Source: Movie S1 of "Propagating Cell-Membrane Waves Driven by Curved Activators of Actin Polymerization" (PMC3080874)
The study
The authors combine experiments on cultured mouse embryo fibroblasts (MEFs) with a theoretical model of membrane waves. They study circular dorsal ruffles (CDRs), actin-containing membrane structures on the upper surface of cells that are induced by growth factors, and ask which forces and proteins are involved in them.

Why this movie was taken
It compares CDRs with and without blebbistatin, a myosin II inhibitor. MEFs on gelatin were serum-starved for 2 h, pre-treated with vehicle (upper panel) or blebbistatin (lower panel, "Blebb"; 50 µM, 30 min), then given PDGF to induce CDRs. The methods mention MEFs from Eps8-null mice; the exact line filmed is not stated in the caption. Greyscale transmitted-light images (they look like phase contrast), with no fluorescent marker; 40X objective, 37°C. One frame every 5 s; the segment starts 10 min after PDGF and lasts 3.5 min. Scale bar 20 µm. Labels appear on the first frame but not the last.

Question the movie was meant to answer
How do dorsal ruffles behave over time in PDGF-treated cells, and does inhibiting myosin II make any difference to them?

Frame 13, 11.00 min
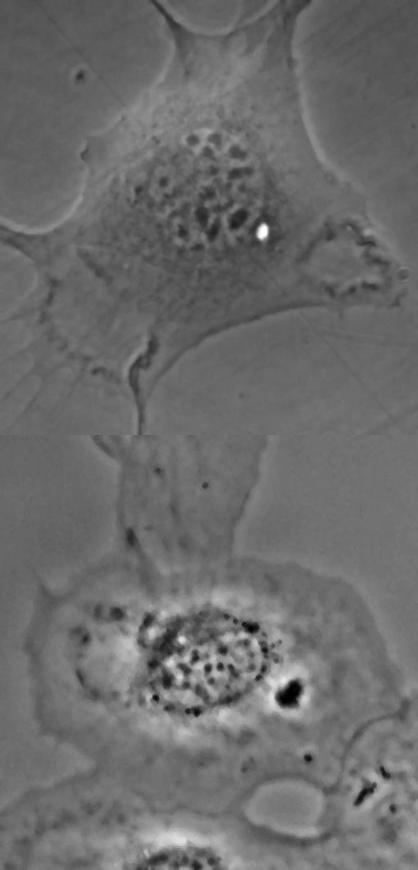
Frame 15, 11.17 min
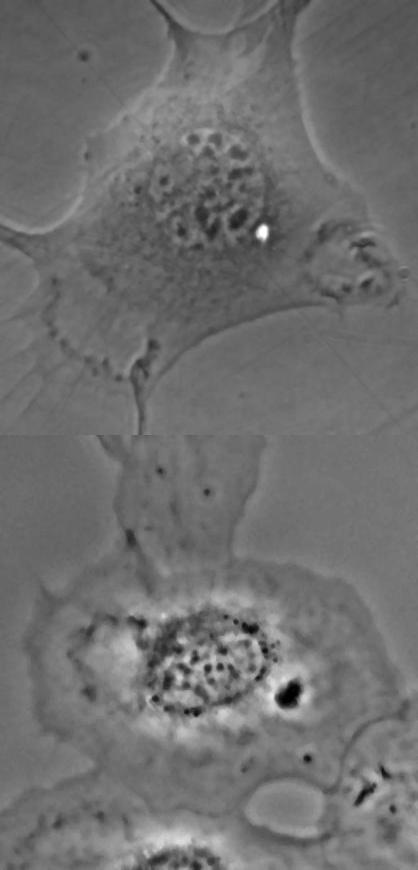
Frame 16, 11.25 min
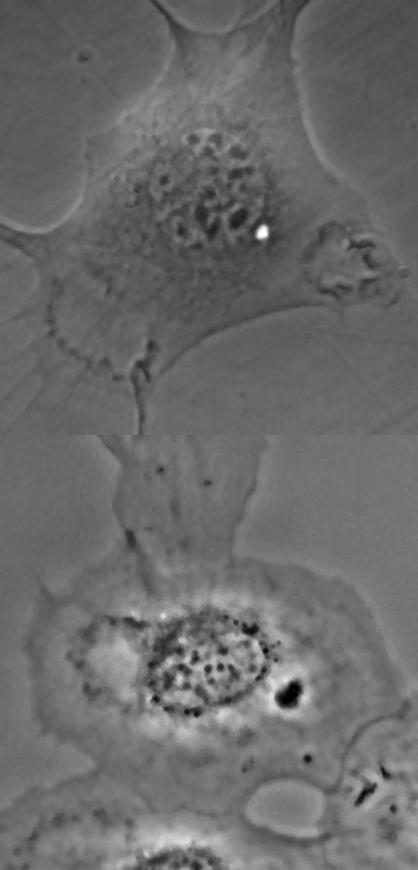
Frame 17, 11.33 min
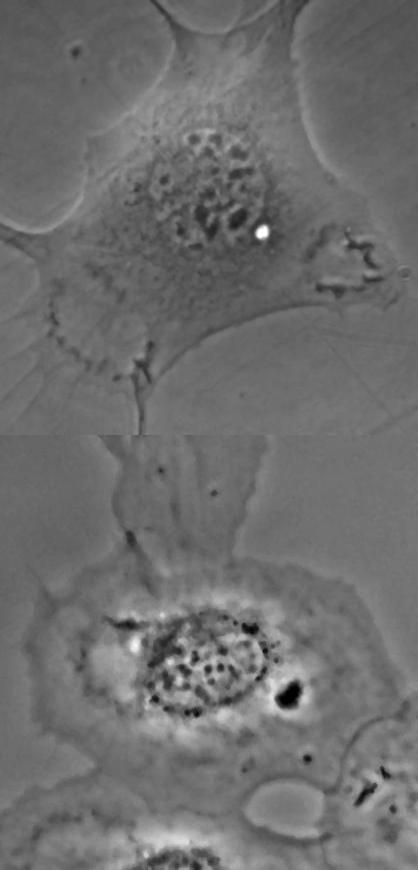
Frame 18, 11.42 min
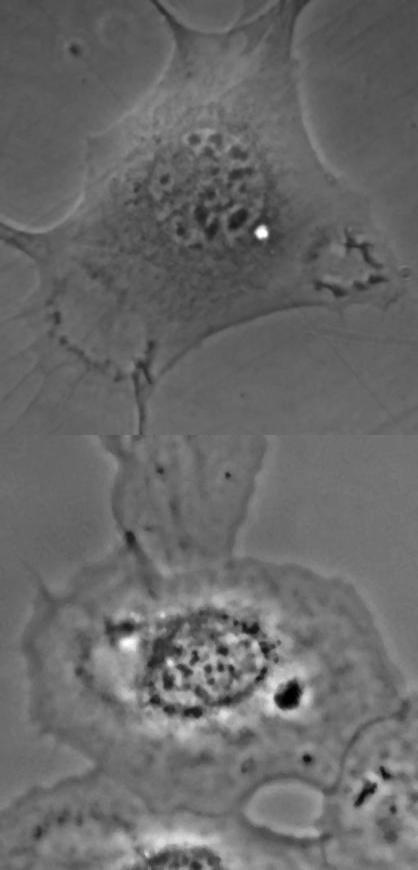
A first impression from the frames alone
The dense fold travels sideways along the ring, possibly in two successive passes in the same direction. The notes describe the bar, ridge, knot and slanted fold as separate local gains and losses. Read in order, they may be one travelling feature. From about 11.33 to 11.83 min the darkest fold shifts from the nuclear edge along the arc to the outer corner. This is very roughly 8 µm in 30 s, fast at first and then stalling. Its trailing end disappears while its leading end extends a few µm. The bright spot beneath it moves the same way between 11.33 and 11.50 min. An earlier bar shows a similar outward drift from about 10.58 to 11.00 min, after which a curled fold appears at the nuclear edge. This could be an actin pulse running laterally along the ring, periodically renewed at the nuclear edge, on top of the much slower inward closure. It would suggest excitable lateral propagation rather than random patch turnover, and it happens with myosin II inhibited. The alternative is uncorrelated fading and strengthening within a fixed ridge.

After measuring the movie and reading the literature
A dark fold slides along a closing ruffle
In one myosin-inhibited cell, the darkest fold of a closing surface ring shifts about 8 µm sideways along the ring in half a minute, partly by sliding and partly because one fold fades while its neighbour grows.

What could not be tested comes first. The movie has no actin or membrane marker, so 'actin pulse' is untested; the other movies are simulations, so repetition is too. Of the reader's two passes, one is robust, in one cell.

A circular dorsal ruffle is a ring of raised membrane that shrinks inward. In the blebbistatin-treated cell its darkest fold does shift sideways between frames 14 and 24. The timed part, frames 17-23, covers about 7.6 µm in 30 s and then stalls. Drift and focus do not explain it. In a ring-following angle-time plot the track beats surrogate flicker with 4 of 4 assumed centres, and the test recovers a planted moving blob.

The shift is a composite. At first the fold moves inward as much as sideways (2.6 and 2.4 µm), which is largely ordinary closure. Then it fades nearly in place while a second fold grows about 3 µm further along, a handover. Only the last stage is nearly pure sliding: 4.7 µm along the ring, at 0.29 µm/s falling to 0.16 on average.

Several results go against a renewed, travelling pulse. The earlier pass breaks into pieces that stay put, and the slant test finds no robust track in its direction. The same arc closes at about 0.12 µm/s, so closure is not always 'much slower'. Neither vehicle ring has a robust track, although 1 of 6 settings reached p 0.033, so no treatment difference is shown. I also considered vesicles sealed one by one in the wake; of two dots one was bright before the fold's peak, so this fails.

One result goes the other way. In the neighbouring blebbistatin cell, cut by the frame, a faint dark bit moves about 4.7 µm along its arc in 35 s. It was found during checking and is weak.

I favour uneven closure with handover between neighbouring folds (about 45%) over a true rim pulse (about 30%). The sliding of the front fold is what keeps the pulse alive.

The source paper averages the ring into a mean radius and shows this cell at one-minute steps; its text and the supplementary figures opened do not show the event. Lateral CDR travel is known: Bernitt and colleagues measured 0.21 µm/s around the nucleus, with spirals and collisions. What is left as new is small: one dense fold moving along a closing rim in one myosin-inhibited cell. Actin and membrane markers at one frame per second, in several cells per treatment, would decide it.

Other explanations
1. Lateral actin or excitable pulse along the rim (the reader's view). For: front fold slides along the ring at 0.16-0.29 µm/s, around the 0.21 µm/s lateral CDR speed of PMC4289068; second cell's dark bit goes (21,848) at f11 to (39,833) at f18, about 4.7 µm in 35 s along its arc. Against: handover in mid-course, rear fold half inward, first pass not robust, so no periodic renewal; the second-cell track is faint (22 units at f13-15), cropped, in a fixed band, and noticed only in the check; no actin marker. About 30%.
2. Uncorrelated flicker of fixed patches. Against: the second pass beats surrogates with 4 of 4 centres. For: fits the first pass and both vehicle rings. About 10% for the second pass.
3. Geometry: radial closure in polar coordinates. Against: the front fold is nearly all tangential for 4 centres. For: the rear fold is half or more inward for 3 of 4. About 10% for the whole.
4. Fold tilt or height seen by phase contrast, without lateral movement of actin. Cannot be tested here; may accompany any rival. About 5% alone.
5. Drift or focus. Excluded.

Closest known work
PMC4289068 (Bernitt 2015; opened for passages): nearest. Same: fibroblast CDRs moving laterally, angle-versus-time kymographs around the nucleus, 0.21 µm/s, spirals, collisions, recurrence. Differs: the whole CDR front travels between nucleus and edge, not a dense fold within a closing ring; no keyword hit for blebbistatin. What is left as new: one dense fold moving along the rim of a closing CDR in blebbistatin, in one cell.
PMC5481797 (Bernitt 2017; passages): wave instability, spirals and break-up of CDRs; contractility not needed. No single fold moving along a closing rim in the passages read.
PMC5902610 (passages): RAB35-driven CDR waves recurring about every 20 min in MEFs, described as excitable; these are whole rings expanding and closing.
PMC8355319 (passages): ruffles expand laterally and collide; one ruffle area often makes several macropinosomes; macrophages.
PMC7616836 (passages): stalled-wave model; macropinocytosis resists myosin II inhibition; CDRs often form multiple macropinosomes.
PMC7614961 (passages): cups close at lip or base, with lobed variants.

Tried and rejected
- First-pass track: not robust.
- Sequential vesicle sealing in the wake: dot A bright from f16, before the fold's local peak (f17); dot B from f23, after it. One of two in the right order.
- Ring-wide rotation: lag-1 angular correlation peaks at 0 degrees.
- Lower arc moving oppositely: slight (x 107 to 96, f23-30), mixed with closure.
- Vehicle rings: 0 of 2 robust, but one centre setting gave p 0.033 for the right ring, so a difference between treatments is not shown.
- Early kymographs included nuclear-edge angles and are replaced by a check.
- Second blebbistatin cell: fixed-band test only, no ring unwrapping possible because the frame cuts it.
- The kymograph test was tried on several windows without correction for that choice.

